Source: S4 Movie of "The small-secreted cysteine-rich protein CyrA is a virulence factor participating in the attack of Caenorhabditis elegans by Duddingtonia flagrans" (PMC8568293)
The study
Duddingtonia flagrans is a fungus that forms adhesive trapping networks, catches nematodes, penetrates their cuticle and grows hyphae inside them. The authors study CyrA, a small cysteine-rich protein with a signal peptide, by tagging it with fluorescent proteins, deleting genes and filming captured Caenorhabditis elegans.

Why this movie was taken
It tests the role of the exocyst, a complex that tethers secretory vesicles to the plasma membrane. The fungus is strain sNH60, in which exoA (orthologue of the exocyst component Exo70) is deleted and which expresses CyrA-mCherry. It was co-incubated with C. elegans on thin low-nutrient agar slides for 24 h at 28°C. A trapped nematode and surrounding fungus are shown in one panel: red is CyrA-mCherry, grey is the transmitted-light image (DIC in the paper). The movie opens with a title card; a clock in minutes is printed, reading 60 min in the last frame. The frame interval is not stated. Scale bar 10 µm.

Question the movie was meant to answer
In fungus lacking exoA, where is the CyrA-mCherry signal during the interaction with a trapped nematode, and does it change over time?

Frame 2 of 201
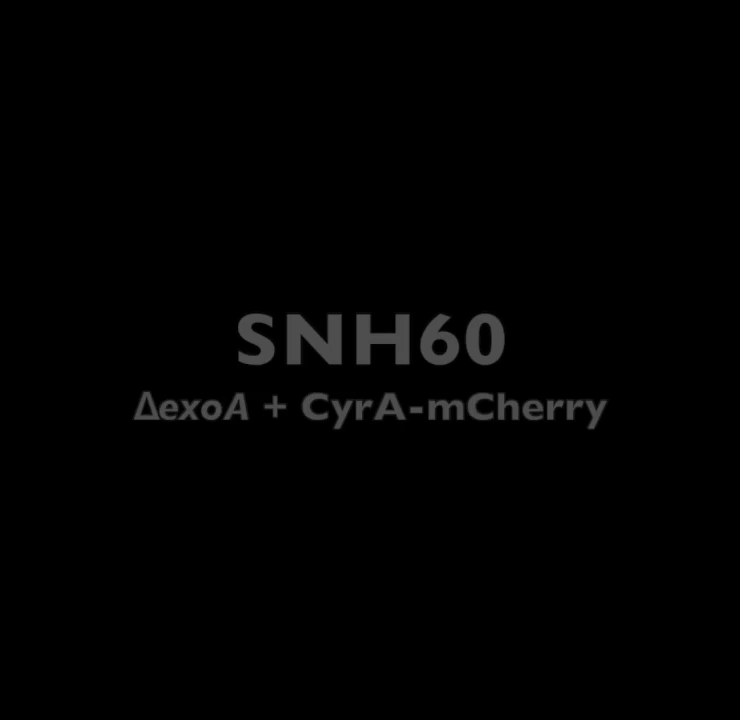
The system is a predator and its captured prey: *Duddingtonia flagrans* forms sticky hyphal traps that hold a *C. elegans*, then bores through the collagen-rich cuticle and grows feeding hyphae through the body. CyrA, a small cysteine-rich protein, carries a signal peptide, so the fungus should send it through the ER and Golgi into secretory vesicles; disulfide bonds probably help such proteins survive outside the cell. In other fungi, vesicles ride the cytoskeleton to sites of growth, where the exocyst, an eight-subunit complex, tethers them to the plasma membrane before SNAREs drive fusion. Exo70 helps anchor that complex by binding membrane phosphoinositides and Rho-type GTPases.

This strain lacks the Exo70 orthologue ExoA, so the experiment asks whether CyrA-mCherry still gathers where the fungus meets the worm. If ExoA is needed, CyrA might stay in scattered vesicles or end up in vacuoles, where mCherry tends to persist; if other tethering routes suffice, it could still concentrate at the penetration site. Without a wild-type panel here, any defect must be judged against other movies.

The frame shows only the title card naming the strain, SNH60 (ΔexoA + CyrA-mCherry), so neither the state of the infection nor the location of CyrA can be read yet.

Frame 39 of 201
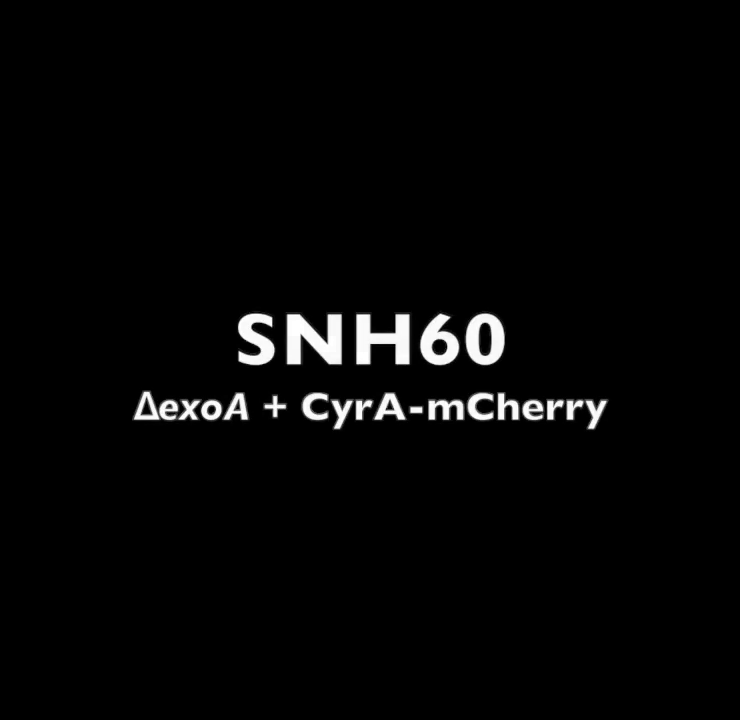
The fungus and its trapped worm have not yet come into view: the title card still names the strain, ΔexoA with CyrA-mCherry, so nothing has been learned about where CyrA sits, and no infection time can be assigned to this stretch.

One point will matter once the cells appear. The co-incubation had already lasted 24 h, so the hyphae that built these traps grew without ExoA. If they look normal, secretion cannot have stopped altogether, because a hypha extends only by delivering membrane and wall-making enzymes to its tip. In budding yeast, losing Exo70 is severe, whereas some filamentous fungi tolerate loss of individual exocyst subunits. A change in CyrA here would therefore probably reflect altered targeting or slower delivery of some vesicles, rather than a general collapse of exocytosis.

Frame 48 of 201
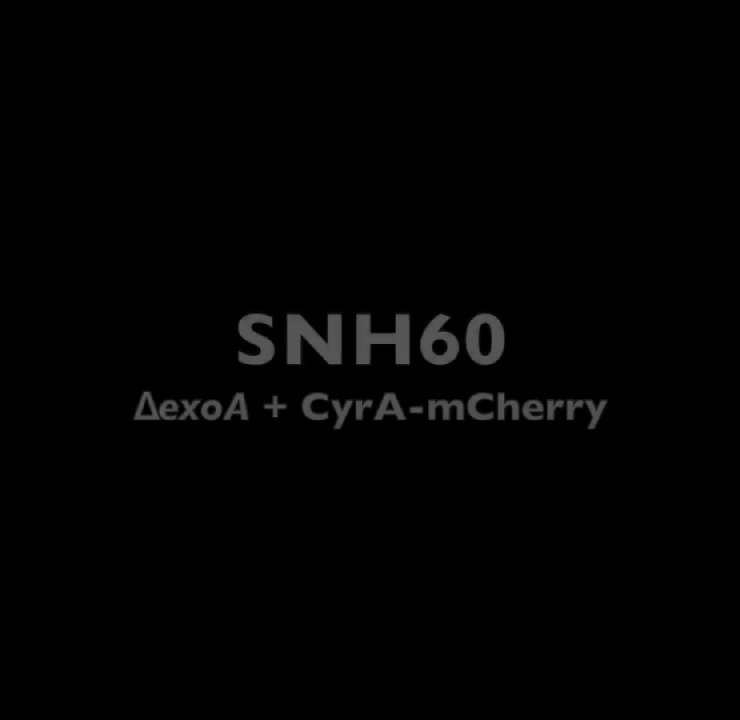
Neither the fungus nor the worm is visible yet; only the title naming the strain fades out, so this dimming is an edit and says nothing about CyrA-mCherry levels or the stage of infection.

When the cells appear, the first thing to settle will be which compartment holds CyrA. mCherry tolerates acidic lumens and resists proteolysis, so signal in large round bodies inside hyphae could be vacuolar material built up over the preceding 24 h rather than protein on its way out. Small puncta that move would fit vesicles in transit better, and a fixed spot at the fungus–worm contact would fit delivery to the penetration site without ExoA. Even that spot would leave a question open, because vesicles docked beneath the membrane and protein already released against the cuticle can look alike at this resolution.

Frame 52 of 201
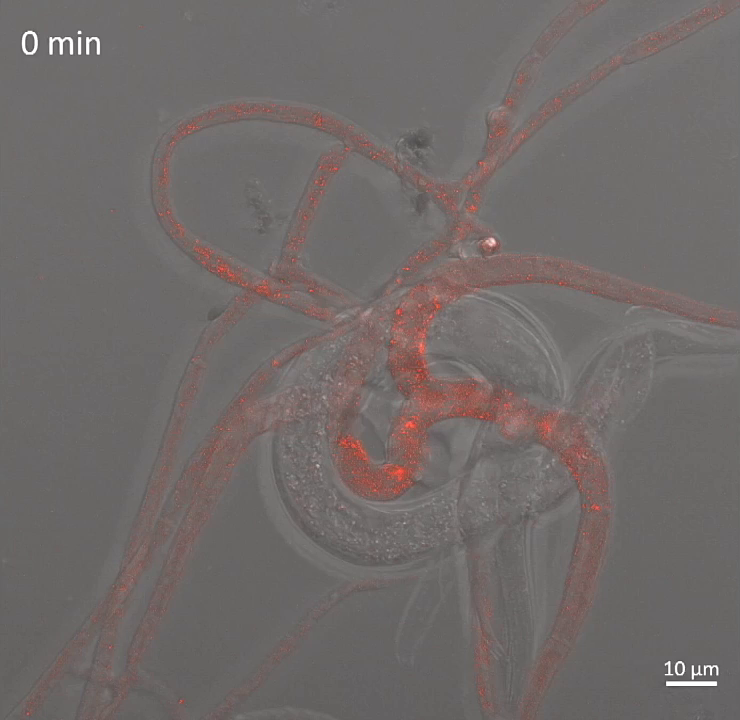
The ΔexoA fungus has captured its prey: a *C. elegans* lies coiled among trap loops. The mutant can therefore still build traps and hold a worm without ExoA, so enough secretion for wall growth and probably adhesive remains, as suspected earlier.

CyrA-mCherry is mostly inside the fungus, as fine puncta along nearly every hypha. It is strongest in the thick, branched trap cells curving against the worm, with denser clusters near the end of the curled branch, and much weaker in distant hyphae. The puncta are small, fitting vesicles or small endosomes better than large vacuoles. Trap cells probably make more CyrA or retain more of it, though their thickness also adds signal.

No single sharp spot marks a penetration site, and the worm's tissue shows little signal. That would fit vesicles accumulating without efficient tethering, but penetration may not have begun or may be out of focus. The clock reads 0 min throughout, so vesicle movement cannot be judged yet.

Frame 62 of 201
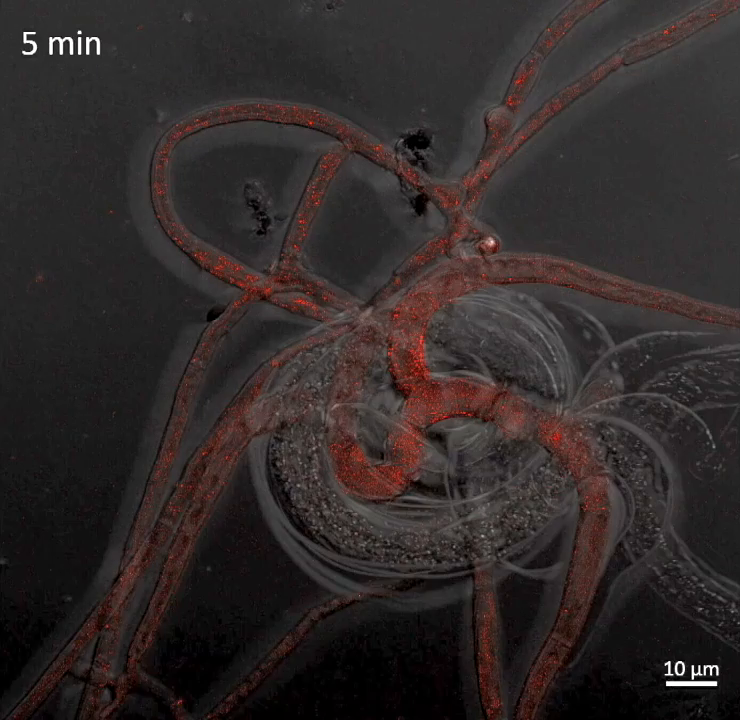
The worm is still alive and struggling: within 5 min its free body beyond the trap has swung to a new position, and its coils appear as several overlapping outlines, probably because one image combines exposures taken as it moved. Its neuromuscular system therefore still works, which fits an early stage of infection, before hyphae have filled the body. The trap loops barely shift, so adhesive and wall withstand the pull without ExoA.

Inside the curled trap branch, the dense CyrA-mCherry clusters seen at 0 min have given way to fine, more evenly spread puncta, while other clusters persist along the trap's upper arm. Carriers may have dispersed along the cytoskeleton, which would suggest they are mobile rather than locked at a docking site. Five minutes is too long to track individual puncta, though, and a focus change could also soften the clusters. CyrA still shows no clear focus against the cuticle; the darker transmitted-light background makes the hyphal signal stand out more and is not evidence of increased CyrA.

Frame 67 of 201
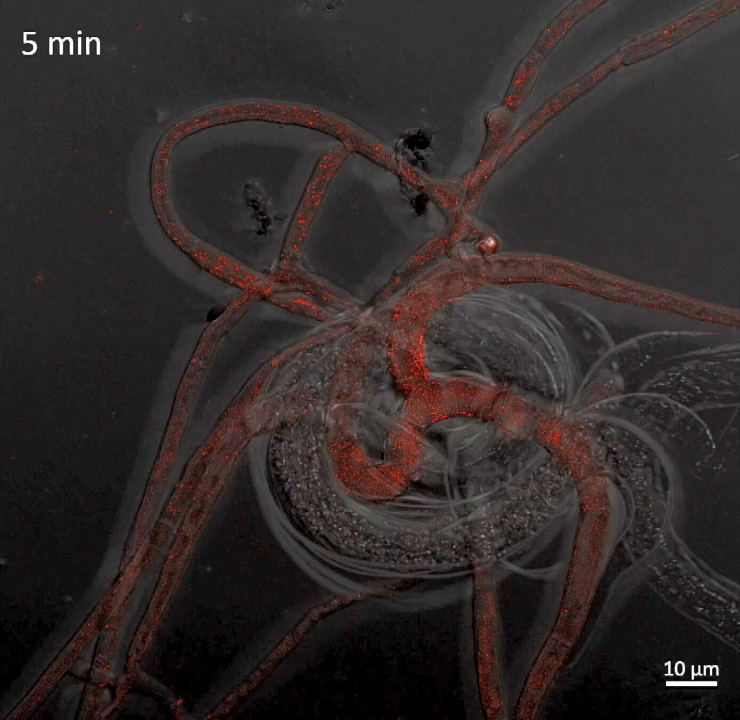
Neither fungus nor worm has changed: the clock stays at 5 min and the CyrA-mCherry puncta keep the same positions, so this is one exposure held on screen. Their stillness does not show that vesicle traffic has stopped.

The held image does refine one earlier point. CyrA lacks a single sharp focus, but it is not evenly spread within the trap cells. Puncta line up along the inner, concave edges of the upper arm and the neighbouring arch, next to the worm's coils. Carriers may therefore reach the cell cortex without ExoA, with transport toward the membrane at least partly intact. Whether they are waiting beneath the membrane, have fused, or have released CyrA into the wall cannot be resolved here. The curvature of a thick trap cell could also make its edge look brighter, so persistence of this pattern at later times would be a better test.

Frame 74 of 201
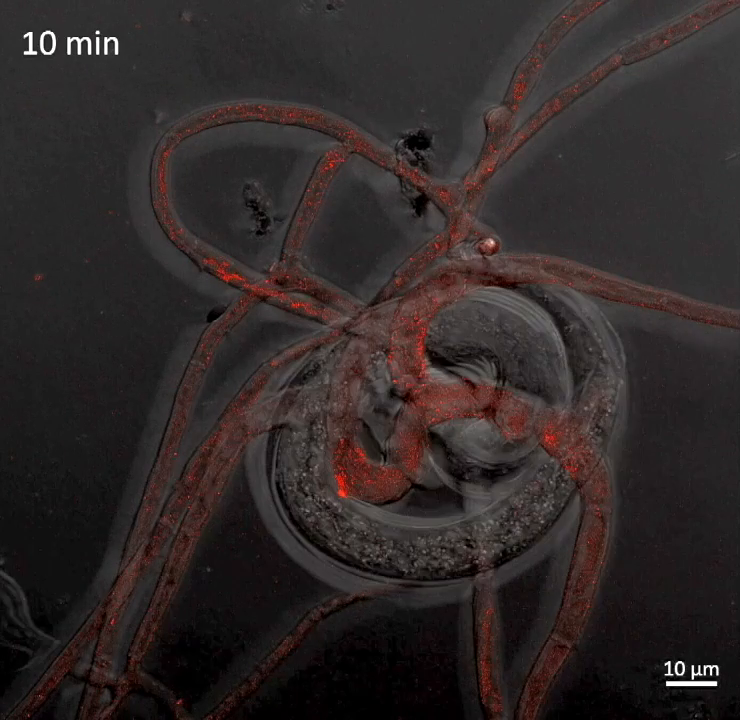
CyrA has now gathered into a compact, bright focus at the outer bend of the curled trap branch, where it borders the worm's coil, so ΔexoA trap cells can still concentrate CyrA locally within 5 min. Carriers may have been moved there and held by another tether, or released CyrA may be collecting in the wall. This changes the earlier reading that CyrA lacked a sharp focus. It is not yet a proven penetration site, since no hypha is seen crossing the cuticle and the worm's tissue remains nearly free of signal.

The edge-aligned puncta persist on the upper arm, supporting a real cortical pool there, but have faded along the arch. CyrA has also condensed into streaks in the loop away from the worm, so clustering does not require contact with prey.

The worm has drawn its free body back into the coil; its blurred, repeated outlines show that its muscles still work, arguing against extensive internal invasion.

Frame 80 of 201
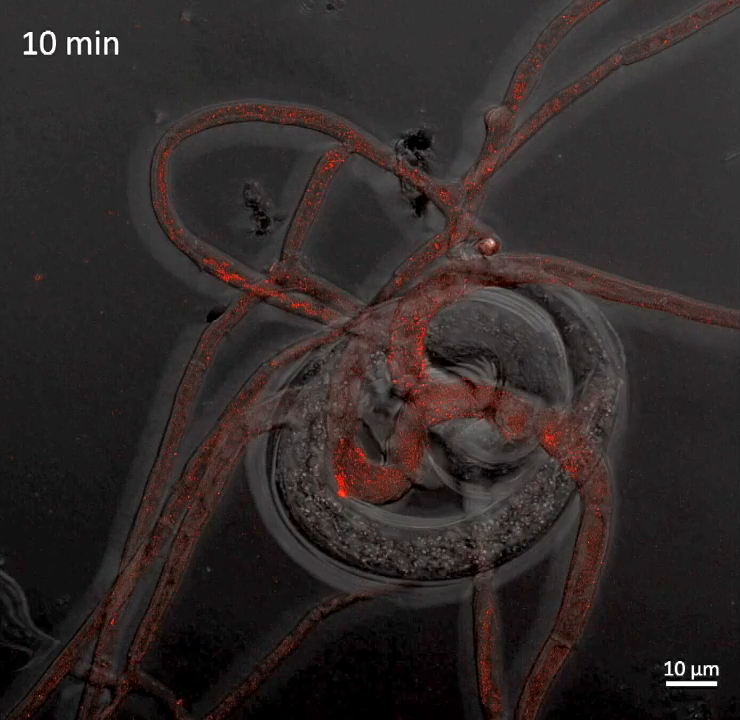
Neither the fungus nor the worm changes here: the clock stays at 10 min and CyrA-mCherry keeps the same pattern, so this is one held exposure, and it cannot show whether the focus is stable or still gaining protein.

The focus in the curled trap branch is an elongated patch 4–5 µm long at the cell's outer edge. Secretory vesicles are typically around 0.1 µm across, so it probably represents many clustered carriers, or CyrA already released and held in the wall, rather than one vesicle awaiting fusion. CyrA also drops off abruptly farther up the same arm. A septum might separate two cells with different CyrA content, but none is clear there, and worm tissue or focus could also dim that arm.

The patch is a new site of accumulation. The dense clusters seen in this branch at 0 min lay elsewhere, along its inner curve and on the far side of the bend, and the outer corner held nothing brighter than ordinary trap cytoplasm at 0 or 5 min. The rest of the cell kept its brightness while this corner more than tripled, so a change of focus alone would not easily explain it.

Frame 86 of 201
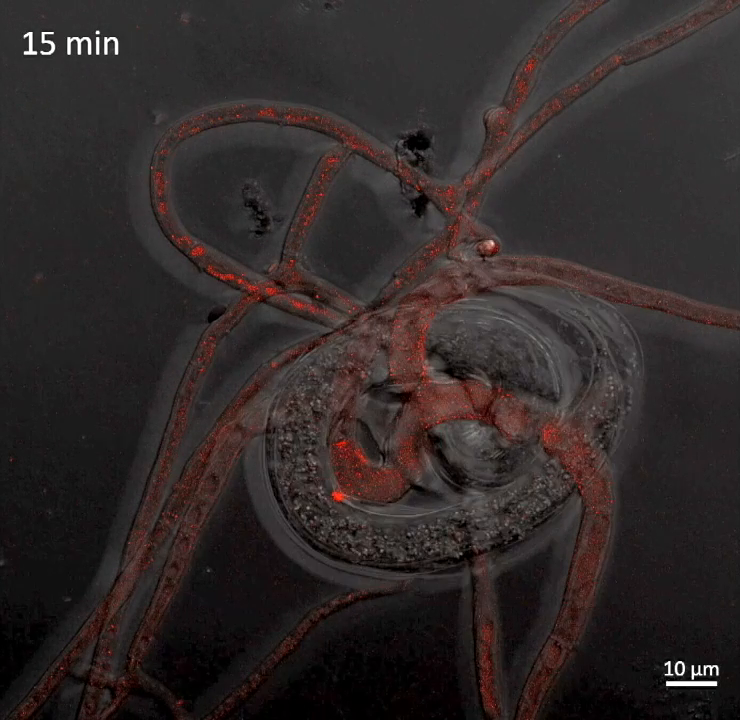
The trap cell now holds CyrA in a compact focus about 2 µm across, at the outer bend facing the worm. The elongated patch seen at 10 min has shrunk to this spot, which keeps its place on the fungus while the worm's coil shifts around it. A second exposure in the same place makes chance clustering or focus less likely and suggests ΔexoA cells can hold CyrA at a defined cortical site, probably through residual exocyst activity or another tether. The spot sits at or just beyond the cell outline, so some CyrA may be in the wall or at the cuticle, but no invading hypha is visible.

CyrA also ends at a sharp transverse boundary at the branch's upper end, which strengthens the case for a septum there. In the loop away from the worm it has gathered into separate, micrometre-sized clumps, perhaps endosomes or vacuoles. Edge puncta on the upper arm have thinned, so that cortical pool is less stable than I suggested. The worm still moves.

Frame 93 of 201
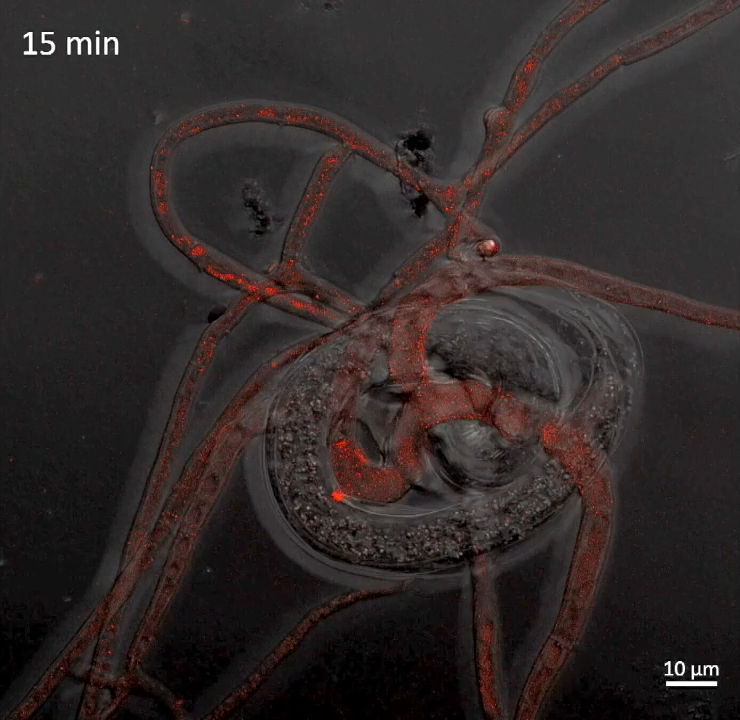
Neither fungus nor worm changes here: the clock stays at 15 min and the CyrA-mCherry puncta and the worm's blurred outlines keep their places, so this is one held exposure and cannot show how long the focus lasts.

The exposure does show where else CyrA collects. In the curled trap branch, a short bright band lies along the transverse boundary, and fainter puncta appear to line a cross-wall in the thick hypha leaving the worm. In other filamentous fungi, such as *Aspergillus*, septa are secretion sites as well as tips, so some CyrA carriers may be reaching septal membranes without ExoA. CyrA held in endosomes beside the septum would look the same.

Fine puncta also follow the concave edge of the arch beside the worm, so the cortical pool I described as fading there has not been lost. The worm's tissue still carries little signal, giving no clear evidence of CyrA delivered into the prey.

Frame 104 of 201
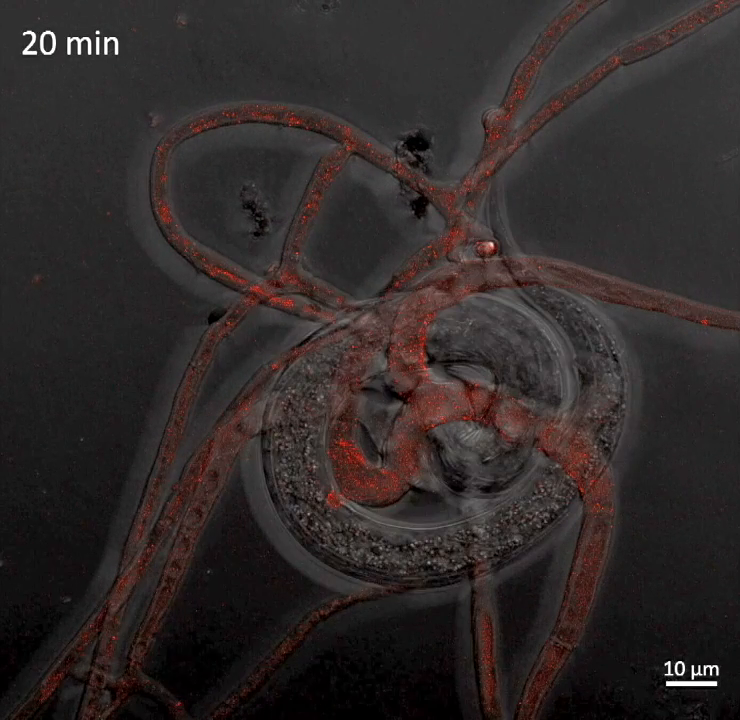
The fungus now seems to be crossing the worm's body wall. At 15 min the intense CyrA-mCherry spot lay on the body-wall line; it has become a dimmer, rounded body about 3.5 µm across whose bulk lies on the worm's side of that line. This probably marks the tip of a penetration hypha or a very young infection bulb, formed within the last 5 min, after CyrA had gathered at the site. If so, ΔexoA cells can still direct secretion there. Overlap in depth, or CyrA held in adhesive outside the wall, could look similar in one plane.

CyrA at the site has fallen to about half while the rest of the trap cell kept its brightness, so bleaching of the whole cell is an unlikely cause; dispersal into the new outgrowth, release or a local focus change could each contribute.

In the same trap cell, the band along the transverse boundary has broken into scattered puncta, so that pool is not fixed at the septum. Puncta line the upper arm's concave edge again, while clumps in the distant loop have become finer, suggesting mobile carriers throughout the network. The worm has shifted its coil again, so it remains alive.

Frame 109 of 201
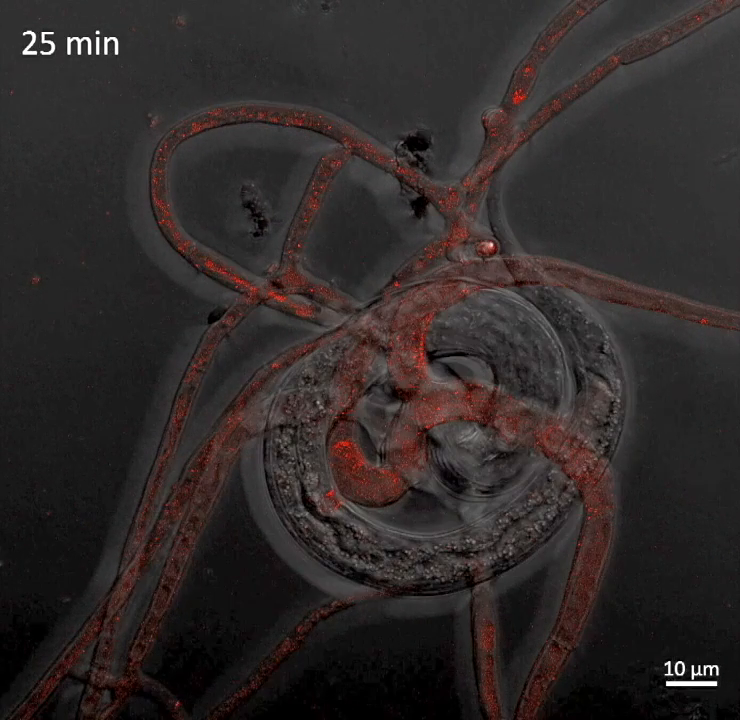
The fungus is settling inside the worm. The rounded body at the outer bend of the trap cell, now about 4 µm across, lies within the outline of the worm's body wall, with CyrA-mCherry brightest near its base beside the trap and fading outward into a paler rounded body. A second exposure on the worm's side of the wall strengthens the penetration reading and weakens the idea of CyrA held in adhesive outside. In this fungus a penetration hypha swells into an infection bulb from which trophic hyphae grow (PMC11237121), and CyrA normally appears at the bulb as soon as it forms (PMC12377627), so this is probably a young bulb, though overlap in depth could still mimic entry. CyrA has not spread visibly through the worm's tissue.

In the same trap cell, scattered puncta have gathered again into a dense cap at the transverse boundary. Exposures 5 min apart cannot show whether the same carriers returned. A new cluster in a hypha far from the prey shows such gathering is not specific to contact. Puncta still line the upper arm's concave edge.

The worm has shifted again, and a dark furrow, perhaps the gut lumen or a tissue fold, now runs through its granular tissue; turning or focus could explain it without damage.

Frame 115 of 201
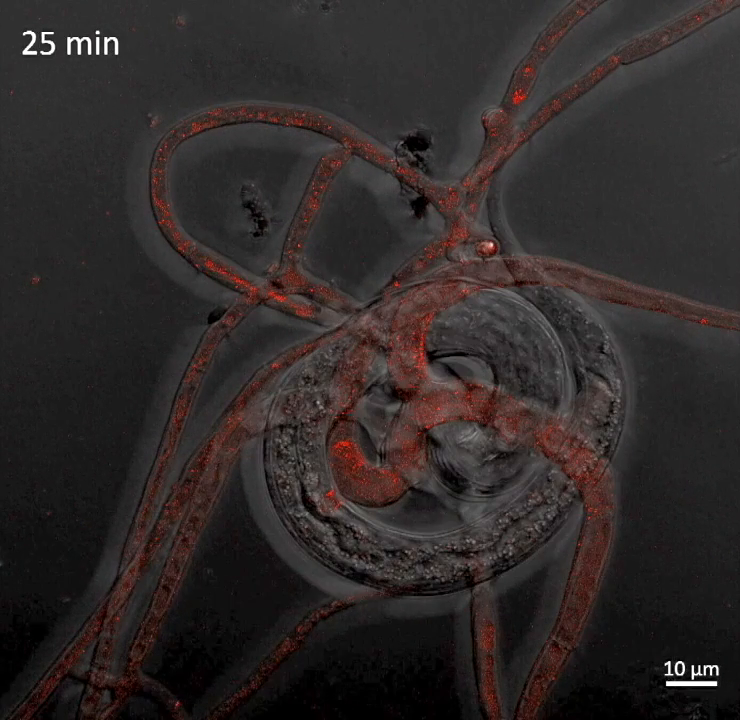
Neither the fungus nor the worm changes here: the clock stays at 25 min, and the CyrA-mCherry puncta, the rounded outgrowth and the worm's coil keep their places, so this held exposure says nothing about whether penetration is progressing.

The exposure does show that the trap cell bearing the outgrowth is also one of the richest in CyrA. Its dense cap ends abruptly at the transverse boundary, and the compartment beyond is much paler. If this is a septum, little CyrA is crossing it, as expected for cargo held in membrane carriers; many related fungi can also plug septal pores with Woronin bodies. The cell attacking the worm may therefore make or retain its own CyrA supply, although overlying worm tissue could dim its neighbour.

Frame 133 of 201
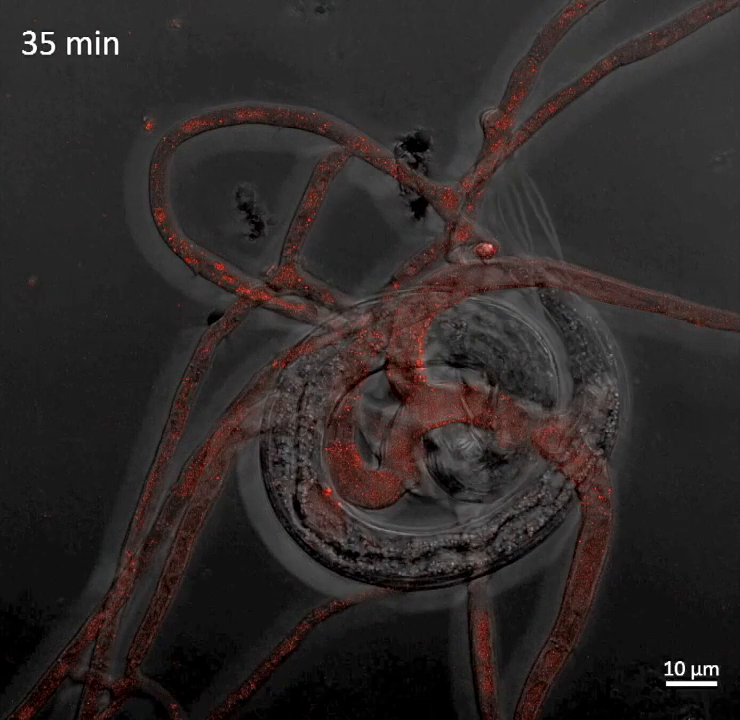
The fungus is swelling inside its prey: the outgrowth from the curled trap branch has expanded within the worm's outline from about 4 µm to nearly 10 µm long over 10 min. This steady growth makes an infection bulb much more likely than chance overlap in depth. Turgor probably drives the swelling, but the bulb also needs new membrane and wall, so substantial exocytosis must continue without ExoA.

CyrA-mCherry stays brightest at the bulb's base, where it meets the trap, while the bulb itself holds fainter signal. CyrA may be delivered to or retained at the penetration neck, but vesicles and protein trapped in the wall look alike here. No clear signal spreads into the worm's tissue.

The trap cell's dense cap has loosened into puncta, leaving a line of them across the cell, which supports a septum. Puncta persist along the upper arm's concave edge, so that cortical pool is sturdier than I suggested at 15 min. Faint repeated outlines of the worm's free end show its muscles still work as the bulb grows.

